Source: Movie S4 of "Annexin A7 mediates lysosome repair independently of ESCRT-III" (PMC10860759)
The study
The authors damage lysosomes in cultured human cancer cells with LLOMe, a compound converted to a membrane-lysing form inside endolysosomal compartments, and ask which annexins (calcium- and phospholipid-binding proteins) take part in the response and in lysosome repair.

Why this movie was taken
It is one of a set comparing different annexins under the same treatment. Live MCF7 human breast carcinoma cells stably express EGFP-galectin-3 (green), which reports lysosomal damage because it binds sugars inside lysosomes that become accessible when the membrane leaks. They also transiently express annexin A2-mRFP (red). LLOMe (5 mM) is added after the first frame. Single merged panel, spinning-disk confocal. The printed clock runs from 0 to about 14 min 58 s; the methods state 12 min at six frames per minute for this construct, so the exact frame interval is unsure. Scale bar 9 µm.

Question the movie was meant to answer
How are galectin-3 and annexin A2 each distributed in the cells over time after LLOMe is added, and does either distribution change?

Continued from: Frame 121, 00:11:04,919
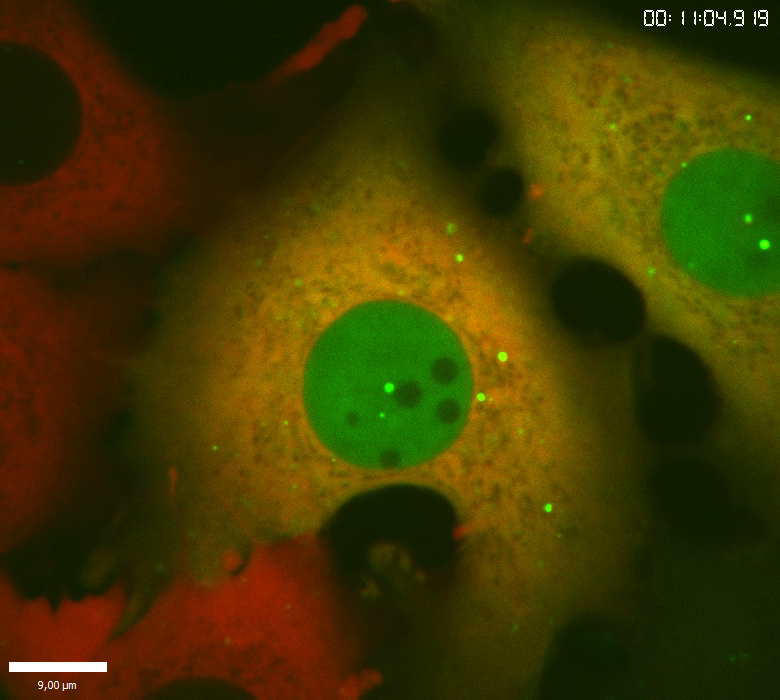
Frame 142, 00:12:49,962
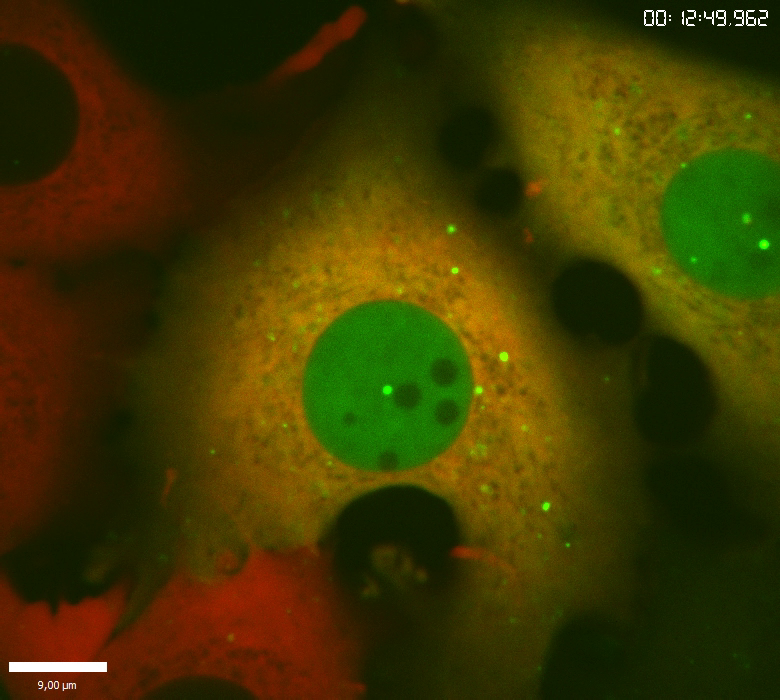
Endolysosomes are now leaking in several cells, the strongest sign so far. The central cell holds about 30 distinct cytoplasmic galectin-3 puncta, roughly three times its early number, and the galectin-poor, annexin A2-rich cell also gains many small ones. Soft, granular patches gather below and right of the central nucleus: one appears by about 11:40 and persists for over a minute, and another becomes clear above it by about 12:15. More grains collect above and left of the nucleus from about 11:30 and sharpen into separate spots. Leaky compartments gathering galectin-3 on their exposed sugars would explain this. The nuclear outline and nucleoli stay sharp, so a large focus change is unlikely, though local organelle movement remains possible. The upper right patch compacts by 11:40 and stays bright to 12:45, so I was too quick to discount its earlier compaction. Most galectin-3 is still soluble, so damage is late and partial.

The central cell's smaller nuclear spot is lost in the last 15 s, and the neighbour gains one within its nuclear outline; neither reports lysosomes reliably.

Annexin A2-mRFP shows no rings or enrichment at the new patches. Its thin process right of the gap lengthens late to about 6 µm, probably ordinary edge remodelling.

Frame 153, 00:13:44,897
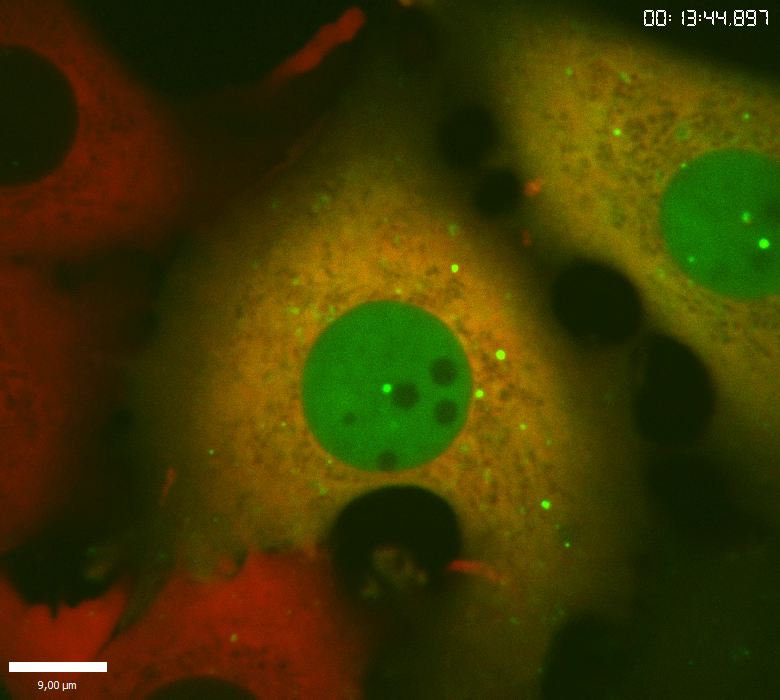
Endolysosomal damage holds level over this minute: the central cell keeps about 30 distinct galectin-3 puncta, but individual sites are unstable. The patch above the upper right punctum loosens from a bright spot into a dim halo by about 13:00 to 13:10. Of the granular patches below and right of the nucleus, the upper one brightens until about 13:25 and then fades back, while the lower loses more than a third of its contrast. Repair or acidic clearance could do this, but movement out of focus is as likely, because the grains already gathered above and left of the nucleus become more compact and brighter over the same time and a soft patch appears near the cell's upper end.

The right-hand neighbour gives a more telling shape: a galectin-3 ring about 1 µm across beside its nucleus, faint from about 12:55 and clearer by 13:45. A swollen endolysosome with galectin-3 bound at its leaky membrane would look like this.

Annexin A2-mRFP shows no matching ring or puncta, so any recruitment stays below detection over its cytosolic pool. The central cell's smaller nuclear spot does not clearly return, so it has probably left the focal plane.

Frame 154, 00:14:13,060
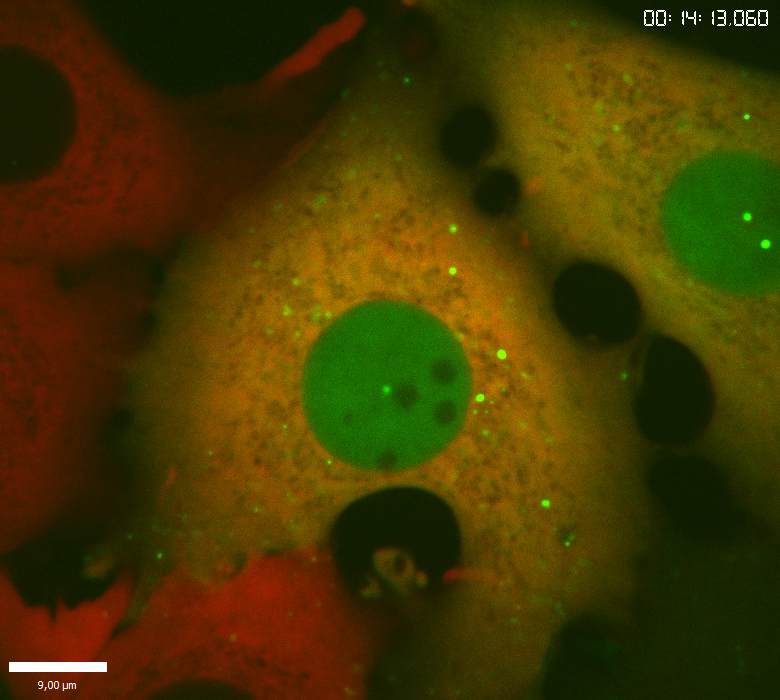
The endolysosomes may not have changed as much as the galectin-3 pattern suggests, because the clock skips 28 s and the focal plane has probably moved toward the base of the cells: thin cell margins, gap edges and mitochondria-like shadows sharpen together, while the central nucleus's profile shrinks, its nucleoli lose contrast and its main spot dims. At this level, the grains above and left of that nucleus resolve into discrete puncta, the upper right patch is again a compact spot, and small puncta appear beside the mobile one and in the cell's outer cytoplasm. The step from about 30 to 40 distinct puncta in the central cell therefore cannot be timed as new damage, and the loss of the right-hand neighbour's galectin-3 ring is not evidence of repair.

The longer trend is not a focus artefact, however. The nuclear profile now matches that of the first five minutes, when the same cell showed only about 10 such puncta, so most of these sites arose since then. Most EGFP-galectin-3 remains soluble. Annexin A2-mRFP still shows no rings or enrichment at these sharper puncta, which strengthens the case against strong recruitment but leaves weak binding possible beneath its cytosolic pool.

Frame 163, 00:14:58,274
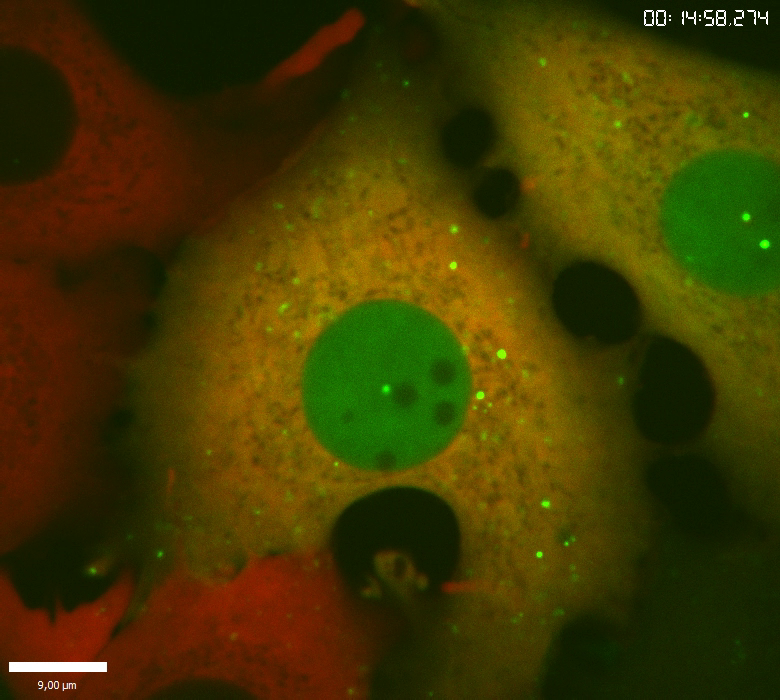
The endolysosomes end the movie clearly more damaged than they began: the central cell holds about 40 distinct galectin-3 puncta against about 10 in the first minutes, and the galectin-poor, annexin A2-rich cell has many small ones too, although most EGFP-galectin-3 is still soluble. In the central cell, a bright punctum appears in the outer cytoplasm beyond the gap by 14:43 and persists for 15 s. Others become clear in the right-hand neighbour's upper cytoplasm by 14:38 and near the far corner of the annexin A2-rich cell by 14:43. Leaky endolysosomes exposing their sugars would explain these, but such abrupt arrival suits organelles moving into the plane better than gradual galectin-3 loading. The sharp shadows and nucleoli change little, so another large focus shift is unlikely. The grains above and left of the central nucleus keep rearranging, as mobile organelles would.

Annexin A2-mRFP shows no rings or enrichment at the new puncta; its average signal there is within about 1% of the cytosol beside it. It stays cytosolic and out of the nucleus, as before LLOMe, and its overall dimming by more than a third with an almost constant nuclear share probably reflects bleaching. This movie therefore shows no detectable lysosomal recruitment, although weak or brief binding could still be hidden by the soluble pool.

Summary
Galectin-3 stays soluble while lysosomal membranes hide their inner sugars, and leakage should gather it into puncta; escaping calcium could also draw annexin A2 onto damaged membranes. At 0:00 EGFP-galectin-3 filled cytoplasm and nucleus with a few existing puncta, while annexin A2-mRFP was cytosolic and nearly absent from nuclei. LLOMe was probably added in the recording pause between 0:10 and 1:19. Until about 6 min the endolysosomes showed no clear new leakage; the central cell kept about 10 distinct puncta, one moving about 1.3 µm near 5 min. Between about 6:15 and 8:34 spots brightened gradually in the annexin A2-rich cell. The central cell's puncta then rose to about 15 by 10 min and 30 by 12:25, with a patch from 10:05 and granular patches by 11:40 to 12:15. A galectin-3 ring about 1 µm across, seen from 12:55 to 13:45, resembled a swollen leaky endolysosome. By 14:58 about 40 puncta were visible, some revealed by a focus shift near 14:13. Annexin A2 formed no vesicle rings or puncta. Annexin A2-rich protrusions kept remodelling, and one withdrew by 8:34.

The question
Yes for both proteins, with limits. Galectin-3 changes: most stays soluble, but distinct puncta in the central cell roughly triple before the focus shift, while the nuclear profile and nucleoli stay sharp. They reach about four times the early number at the end, when the nuclear profile matches that of the first five minutes. This fits late, partial endolysosomal leakage beginning some 6 to 10 min into the clock, though organelle movement blurs the onset at single sites. Annexin A2 does not detectably move: it remains cytosolic and largely outside the nucleus at 0:00, 6:49, 11:04 and 14:58, and its average signal at late galectin-3 puncta is within about 2% of the adjacent cytosol. In the companion annexin A7 movie under the same treatment, the same measure gives about 20% enrichment and rings are plain by eye, so strong recruitment would have been seen. Weak or brief binding could still hide beneath the soluble pool. One field without an untreated control cannot by itself attribute the new puncta to LLOMe.

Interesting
A spot at the edge of the annexin A2-rich cell brightens over about a minute and a half to 7:55, then falls to under half by about 8:55. It may be one endolysosome loading galectin-3 and then being repaired or cleared, but drift through focus would look alike. Confidence is low. Z-stacks with a lysosomal marker and a repair-protein reporter would separate these.

Galectin-3 spots lie within nuclear outlines before treatment; in the central cell one stays nearly fixed while a smaller one wanders, fades and reappears until about 12:45. They could be nuclear bodies or overexpression aggregates, and would inflate automated damage counts. I am fairly sure they are not lysosomes. Z-stacks, lysosomal markers and staining of endogenous galectin-3 would test this.

The annexin A2-rich cell withdraws its edge beside the gap between about 7 and 10 min, and its protrusions shrink, as new galectin-3 spots appear in that cell. Calcium-driven contraction is possible, but ordinary motility is equally likely. Vehicle controls, a calcium reporter and myosin inhibition would separate these.

